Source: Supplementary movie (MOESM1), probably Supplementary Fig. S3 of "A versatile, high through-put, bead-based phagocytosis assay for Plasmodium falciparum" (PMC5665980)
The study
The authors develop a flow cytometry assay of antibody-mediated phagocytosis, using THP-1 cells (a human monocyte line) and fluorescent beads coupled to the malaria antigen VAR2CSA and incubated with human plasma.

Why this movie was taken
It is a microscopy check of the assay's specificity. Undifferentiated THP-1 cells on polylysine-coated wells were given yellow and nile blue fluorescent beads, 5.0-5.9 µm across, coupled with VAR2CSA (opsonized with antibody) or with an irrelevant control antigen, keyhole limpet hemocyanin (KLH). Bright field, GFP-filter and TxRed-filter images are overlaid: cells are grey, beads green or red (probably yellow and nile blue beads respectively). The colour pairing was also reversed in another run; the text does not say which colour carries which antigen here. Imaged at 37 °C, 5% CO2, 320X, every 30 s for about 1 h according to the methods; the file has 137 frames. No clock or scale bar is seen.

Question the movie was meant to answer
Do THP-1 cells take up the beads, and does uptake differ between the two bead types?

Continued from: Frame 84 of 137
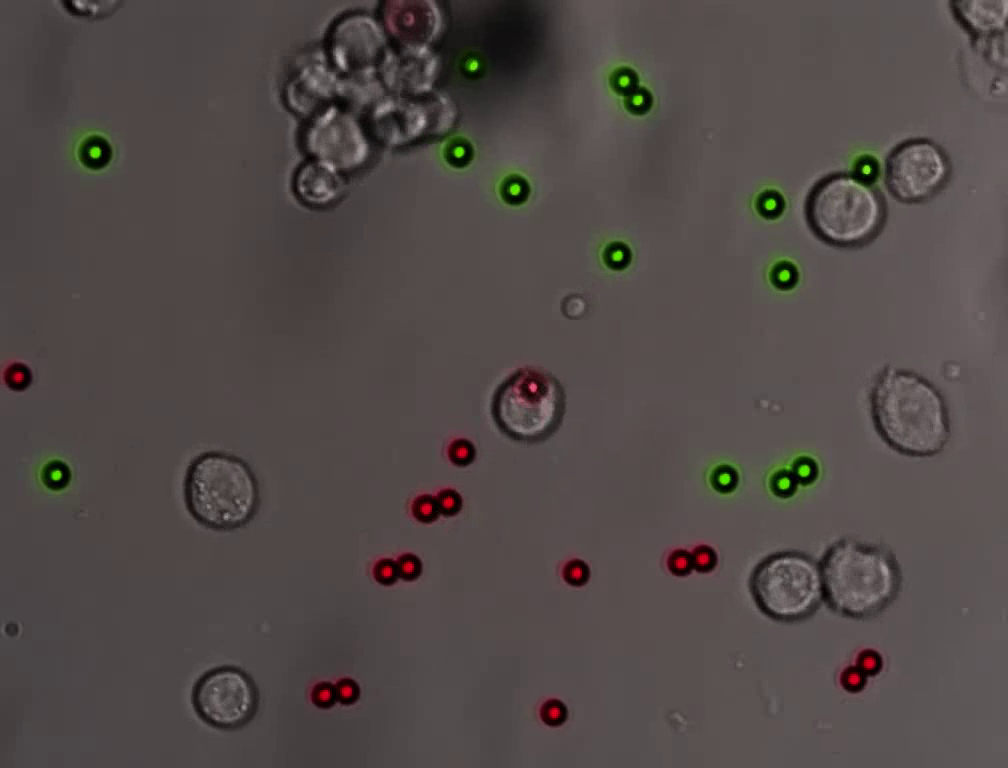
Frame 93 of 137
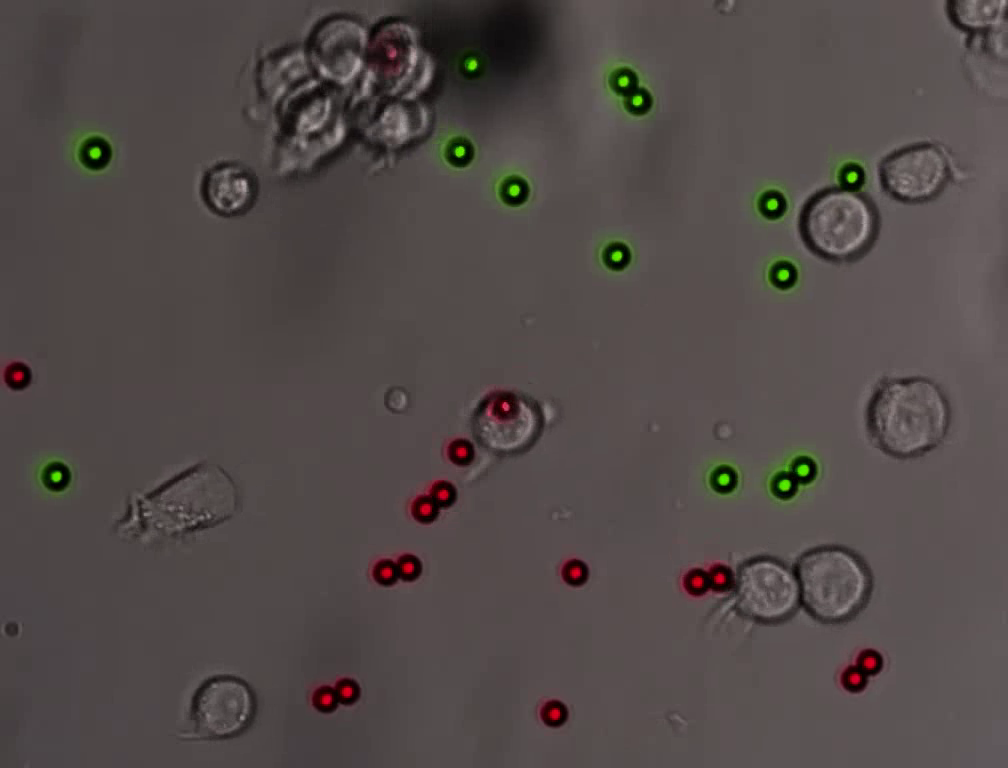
The central monocyte keeps its TxRed-filter bead, which strengthens the case for ingestion: over about 4.5 min, cell and bead move together past stationary free beads. The cell also puts out short projections and a small bleb. In the clump, a second TxRed bead stays within one cell's outline as that cell shifts, again fitting uptake, though overlap cannot be excluded.

A new capture may be starting in the lower touching pair of cells. Within the last minute, a TxRed bead pair moves nearly one bead diameter toward the cell beside it, while that cell barely moves and thin processes appear near the contact. Other free beads do not share this shift, so retracting filopodia or adherent membrane probably pulled the pair in; both beads remain outside.

The long-held GFP-filter bead also moves with its cell but stays outside, so attachment need not lead to engulfment. A bead-free monocyte elongates and forms a ragged projection, so polarization still occurs without a target.

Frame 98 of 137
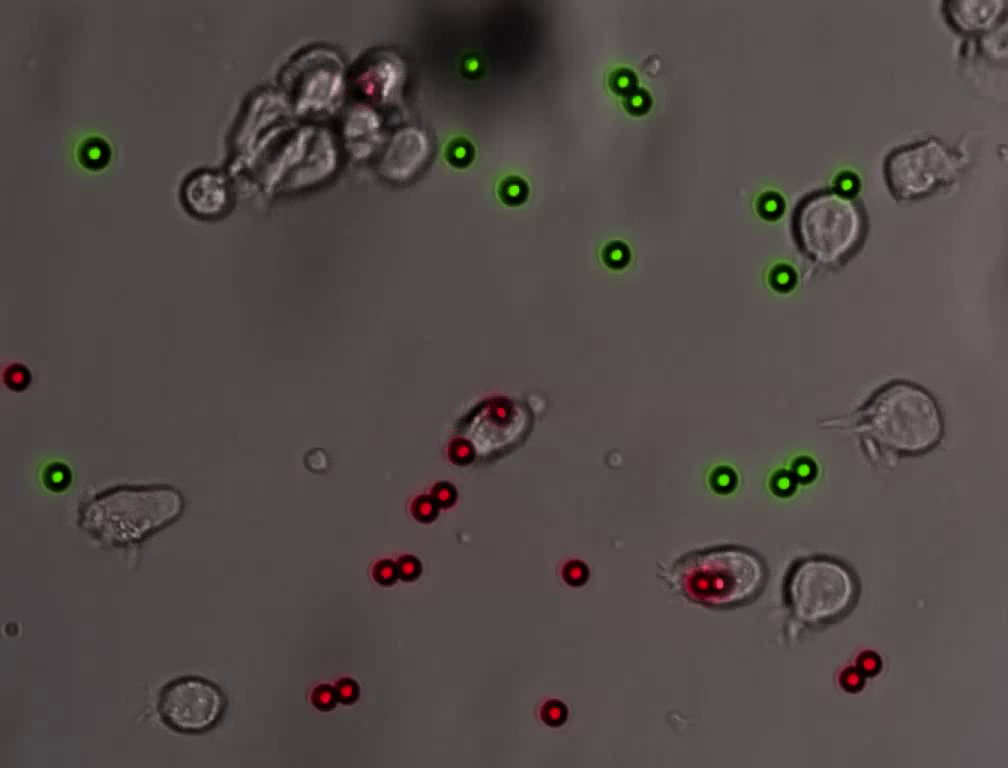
The lower monocyte now engulfs the TxRed-filter bead pair, the clearest phagocytosis so far. Pale membrane with fine spikes surrounds both beads within about 1.5 min; the cell body then follows over them and separates from its partner. By 2.5 min both beads lie well inside its outline, in line with Fcγ receptor cups timed at 2-3 min in macrophages (PMC7948798). The beads hardly move now, so after the earlier tug that brought the pair about a bead diameter closer, the cell mainly advances over them. Drift may help carry the body, but the enveloping membrane probably reflects actin polymerization driven by receptors on both beads. The beads now look closer together, perhaps because the pair tilts within the cell.

The central monocyte keeps its first TxRed bead while its edge tapers against a second, still outside.

The long-held GFP-filter bead moves with its cell, uningested. A clump cell's projection nears another GFP bead, then withdraws. TxRed more probably marks the opsonized beads, though the two types are unevenly distributed among the cells.

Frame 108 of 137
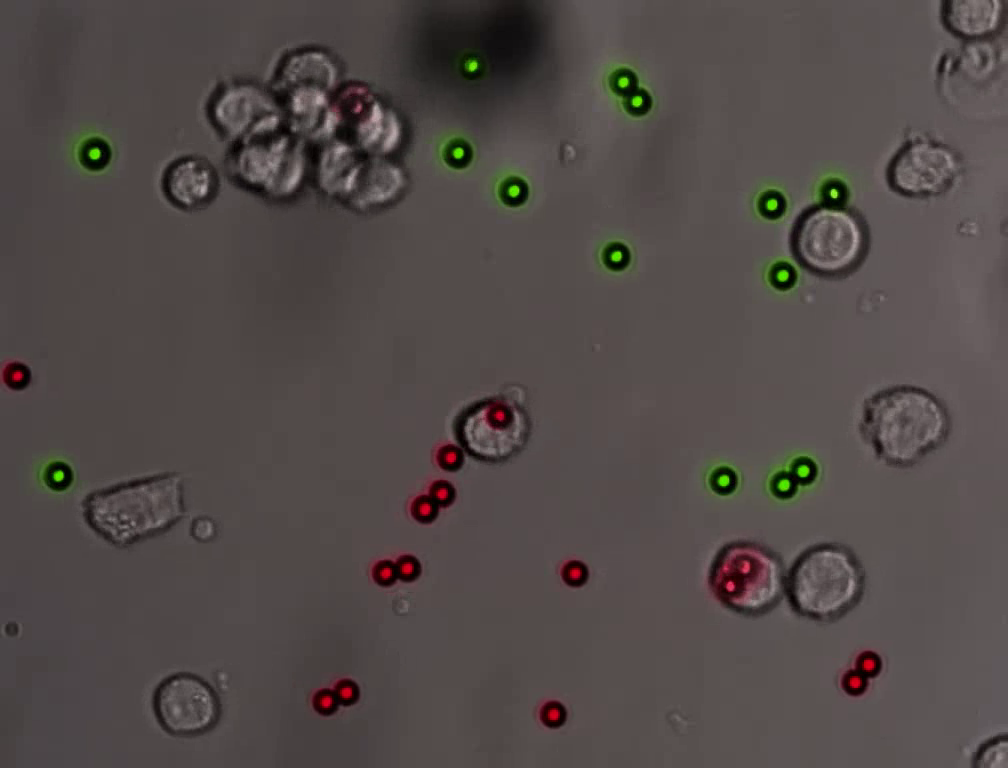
The lower monocyte is now handling its TxRed-filter bead pair as internal cargo, which supports true uptake. Over about 5 min, the pair turns from side by side to nearly stacked, then oblique, and shifts just over a bead diameter with the cell while nearby free beads stay put. The cell meanwhile pulls in its spiky edge and rounds up, probably as actin disassembles around the phagosomes and cortical tension recovers. Whether the beads share one phagosome cannot be seen.

The central monocyte keeps its first TxRed bead, but its taper withdraws as it rounds and the second bead slips outward, barely touching. Earlier uptake therefore does not guarantee another. The clump's TxRed bead stays within a cell outline as the cells rearrange, though overlap remains possible.

The long-held GFP-filter bead still rides outside a monocyte that rounds up without enclosing it; the same cell also touches a second GFP-filter bead on its opposite side for a while and takes in neither. Away from beads, one cell replaces long projections with a broad, ruffled edge, so reshaping remains target-independent.

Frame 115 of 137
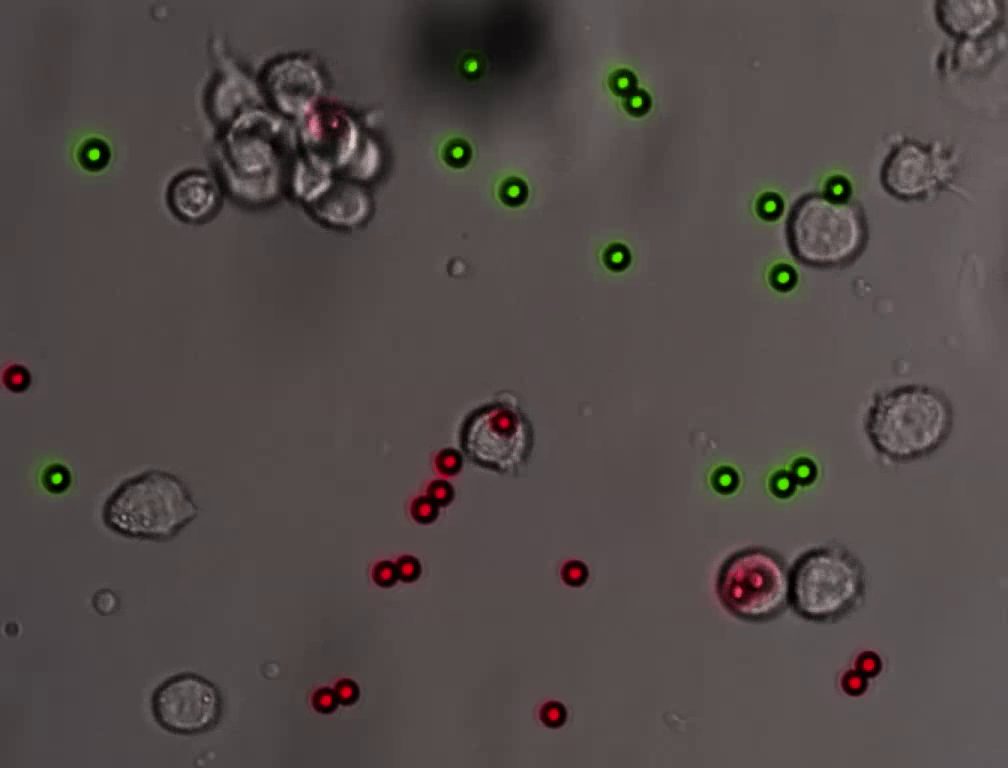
The monocytes take in no new bead over these 3.5 min and keep what they have already captured. In the lower cell the TxRed-filter pair turns from oblique to flatter as the cell shifts slightly and stays round, as expected of cargo moving with the cytoplasm. TxRed light now fills much of that cell, but this is probably glow from defocused or refracted bead light, not released dye. In the rearranging clump, the TxRed bead moves about a bead diameter with its host cell, further favouring uptake. The central cell carries its first bead along while its far edge turns bumpy, and its second contact still produces no cup.

The long-held GFP-filter bead follows its monocyte first one way and then back while nearby free beads stay put, so the two are truly attached. The cell broadens and pales, probably by spreading, yet leaves the bead outside: binding and engulfment are separable steps.

Away from beads, one monocyte sprouts branching spikes and a clump cell extends a long process, so actin remodelling continues without targets.

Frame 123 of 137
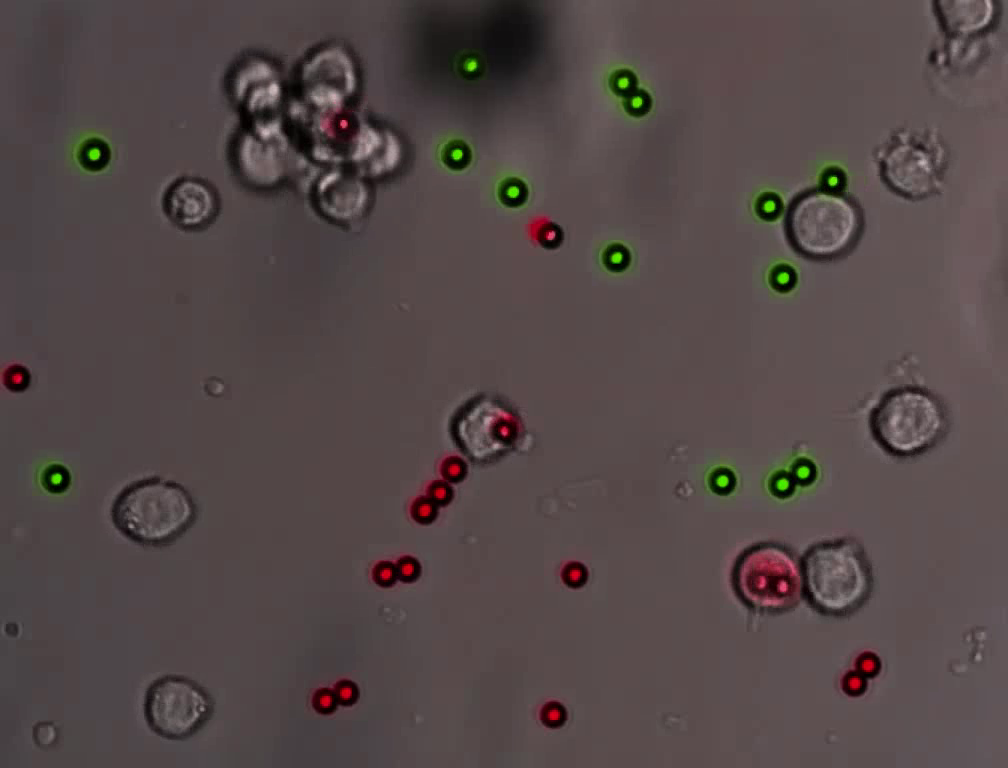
The monocytes capture no new bead over these 4 min; they carry and reposition what they hold. In the lower cell the TxRed-filter pair turns from oblique to nearly level and moves along as the cell shifts past stationary beads, again fitting internal cargo. The central cell broadens with a ruffled edge, then contracts within the last 30 s or so, leaving its bead close to the opposite margin from its second contact. Cortical contraction or cell rotation could shift a phagosome this way, but a bead so near the edge, with its dark rim visible again, makes complete enclosure less certain than I said. The second bead still triggers no cup.

The GFP-filter bead stays attached to its rounding, smoothing monocyte but remains outside. A TxRed bead newly appears away from cells; its fluorescence is offset from its outline, so it was probably drifting between exposures. The clump rearranges abruptly at the same time yet still carries its own TxRed bead, so expulsion of that bead is unlikely.

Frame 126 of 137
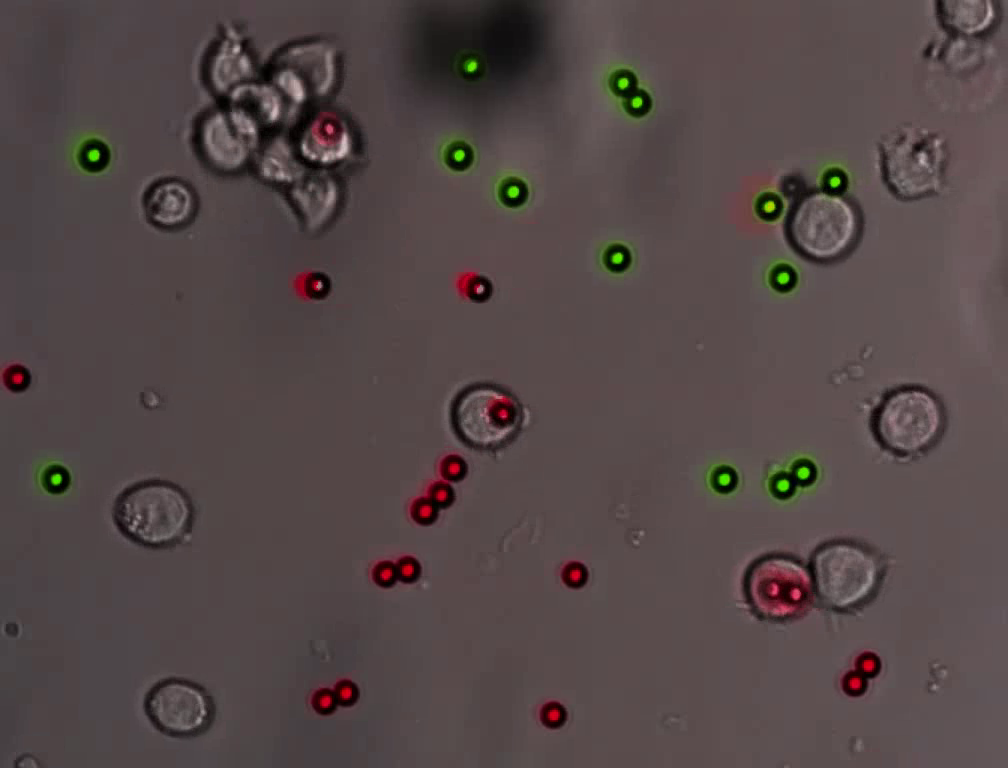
The monocytes take up no new bead in these 1.5 min, but the central cell now looks more convincingly like one that has eaten. It becomes rounder and smoother, and its margin passes outside the TxRed-filter bead, which shifts with it. This favours enclosure, though closure of the phagosome cannot be proved from one outline. The cell also draws away from the second bead, probably as cortical tension rounds it up, ending that contact without uptake.

As the clump opens, its TxRed bead lies within one well-outlined cell, strengthening the case for uptake there. Neighbouring clump cells become pointed or spiky without visible targets. The lower cell carries its bead pair as it shifts and puts out fine spikes, while the GFP-filter bead remains outside its rounded monocyte.

More TxRed beads arrive out of focus, and one sharpens while sinking, supporting late settling rather than expulsion. Supply of the two bead types is therefore still uneven, so specificity should be judged cautiously.

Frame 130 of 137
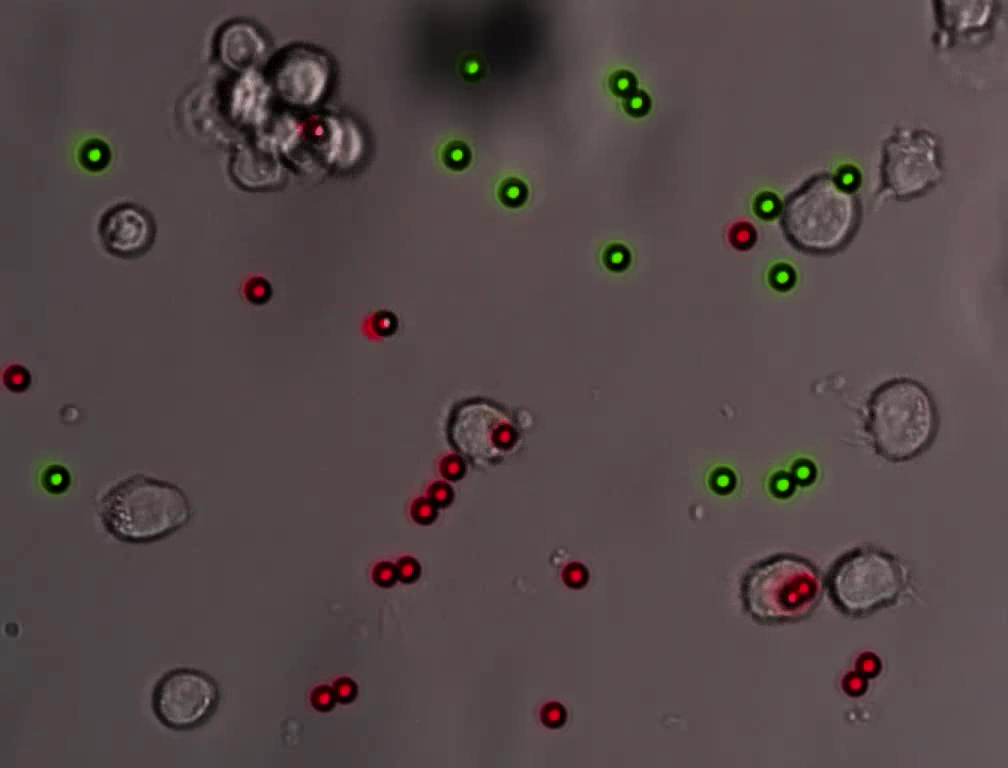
The monocytes take up no new bead in these 2 min, while the lower cell reshapes around its cargo. Between two frames that cell flattens and widens, and its TxRed-filter pair turns from level to oblique and shifts toward the neighbour, which has drawn away. The glow shrinks as the bead rims sharpen, supporting my view that it was optical rather than released dye.

The central cell broadens and again touches its second bead without a cup. Its first bead moves with it but sits at the margin again: it is firmly carried, but complete enclosure remains unproven. The clump's pointed cells round up and then rearrange, leaving their TxRed bead at a cell boundary, which makes uptake there less certain too.

The GFP-filter bead's monocyte tapers toward it, and the bead overlaps the edge slightly; adhesion under tension or an early cup could explain this. One late TxRed bead stops drifting and its offset nearly disappears, confirming settling.

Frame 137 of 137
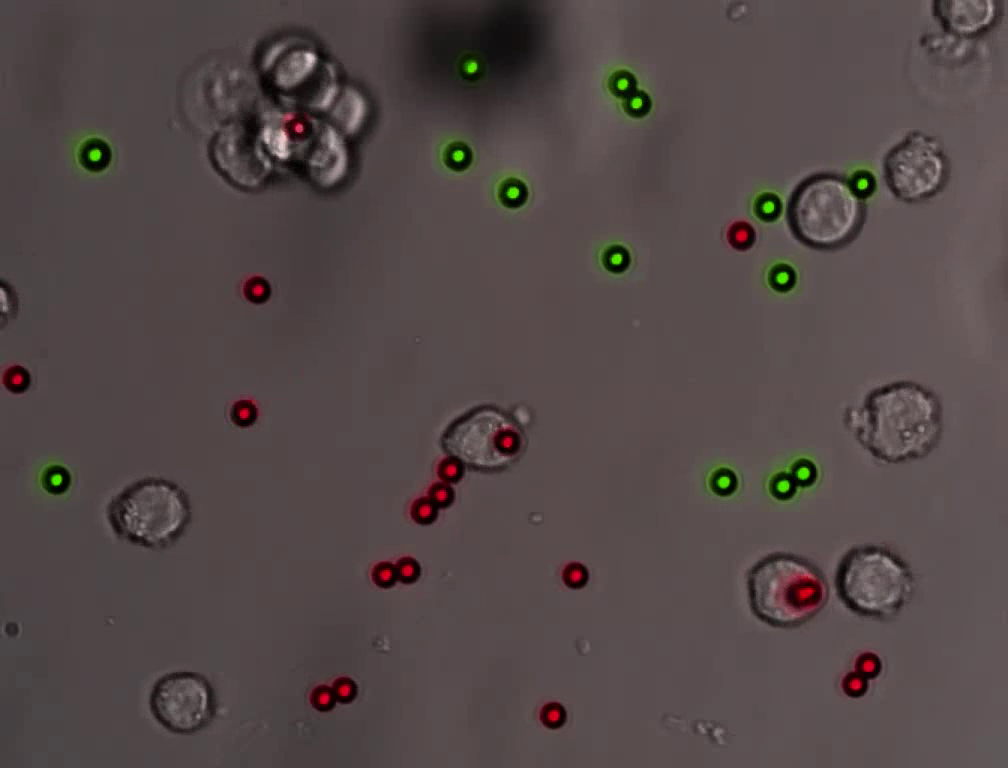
The monocytes end the movie with no new uptake, and the GFP-filter bead tests the cells' selectivity best. Its monocyte loses the taper and rounds up while the bead shifts outward to the margin, so the possible early cup I raised was probably adhesion under tension.

The lower cell keeps its TxRed-filter pair as it rounds; the beads now nearly overlap, probably tilted one above the other, as internal cargo can be. The central cell stretches toward its second bead without forming a cup and carries its first near the margin, so closure stays unproven. The clump's bead shifts among rearranging cells, leaving uptake there unresolved.

A small cell and a free TxRed bead drift the same way over similar distances, so passive transport still brings encounters.

Overall, convincing uptake involves only TxRed beads, despite prolonged GFP-bead contact. This fits Fcγ receptor-driven recognition if TxRed marks opsonized VAR2CSA, but few cells ate and the colour assignment remains inferred.

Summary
THP-1 monocytes meet beads mostly by passive drift and commit to few of them. From other work, IgG on a particle clusters Fcγ receptors, which trigger an actin-driven membrane cup that closes in about 2-3 min in macrophages (PMC7948798). For about the first 30 min, cells touch, push and release both bead types without clear uptake, while some spread on the substrate and round up again. At about 33 min (frame 67), after some 6 min of contact, the central cell grips a TxRed-filter bead, and by 34.5 min (frame 70) the bead lies within its outline. In the same minutes another cell rises partly around a GFP-filter bead, then withdraws. Between 46 and 48.5 min (frames 93-98) the lower cell, after the bead pair has shifted toward it, envelops a TxRed-filter pair as its body advances over both beads. The pair then turns and travels with the cell to the end at 68 min, behaving as internal cargo. The central bead stays with its cell but often near the margin, so phagosome closure is unproven. A clump cell may hold another TxRed-filter bead. No further convincing uptake follows. Receptors and actin are inferred, as neither is labelled.

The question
The movie answers partly. THP-1 cells do take up beads: frames 93-98 show the bead pair being engulfed, frame 115 shows it retained, and frames 67-70 show a probable single-bead uptake. All convincing uptake is of TxRed-filter beads. No GFP-filter bead is visibly engulfed, including one held against a monocyte at frames 84, 115 and 137, although that one is partly wrapped around frame 70. The companion movie of the same assay shows the opposite preference in a denser field: at about 20 min roughly ten cells clearly hold GFP-filter beads and none clearly holds a TxRed-filter bead, and near 60 min roughly 30 cells against 10, counted by eye. If the companion is the run with reversed colours that the authors describe, preference follows the antigen and not the dye, and TxRed marks opsonized VAR2CSA here. That pairing is inferred, and using uptake alone to infer it would be circular. The later TxRed-filter uptake there also suggests that selectivity is not absolute. In this movie only two cells eat convincingly, the bead types are unevenly distributed, and more TxRed-filter beads settle late. A difference is suggested, not measured.

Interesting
1. A monocyte carries a GFP-filter bead for about 25 min, even back and forth, without engulfing it, and around frames 68-72 its edge rises beside that bead to about the midline before sinking back. In macrophages and THP-1 cells given engineered ligands, sparse clustering lowers uptake, and failed engulfments in the macrophages stall or retract (PMC8175083). Weak or absent signalling could explain this, but bead-free cells protrude at the same moment, so the wrapping may be coincidental. I am confident of attachment, but not of its cause. Fcγ receptor blockade, with Syk or actin labelled, could separate nonspecific sticking from stalled phagocytosis.

2. The central cell repeatedly touches a second TxRed-filter bead over about the last 20 min without forming a cup. The first meal may exhaust local membrane or receptors, or that bead may carry little antibody. The same cell had also left a TxRed-filter pair before eating anything, so failure to start may simply be common. This is a tentative reading of one cell. Offering uniformly opsonized beads in sequence, with bead-bound IgG and surface receptors measured, would test it.

3. The central cell takes about 1.5 min to draw in its bead after 6 min of contact, and the lower cell envelops two beads within about 2.5 min, although many earlier contacts fail. Uptake may be limited by starting a cup more than by completing it, as found when ligand spacing on beads was varied (PMC8175083), and a pair may offer more ligand. The speed is clear; the explanation is a guess. Comparing contact-to-uptake times for singles and pairs across antibody densities would test this, and a membrane dye could show whether the pair shares one phagosome.

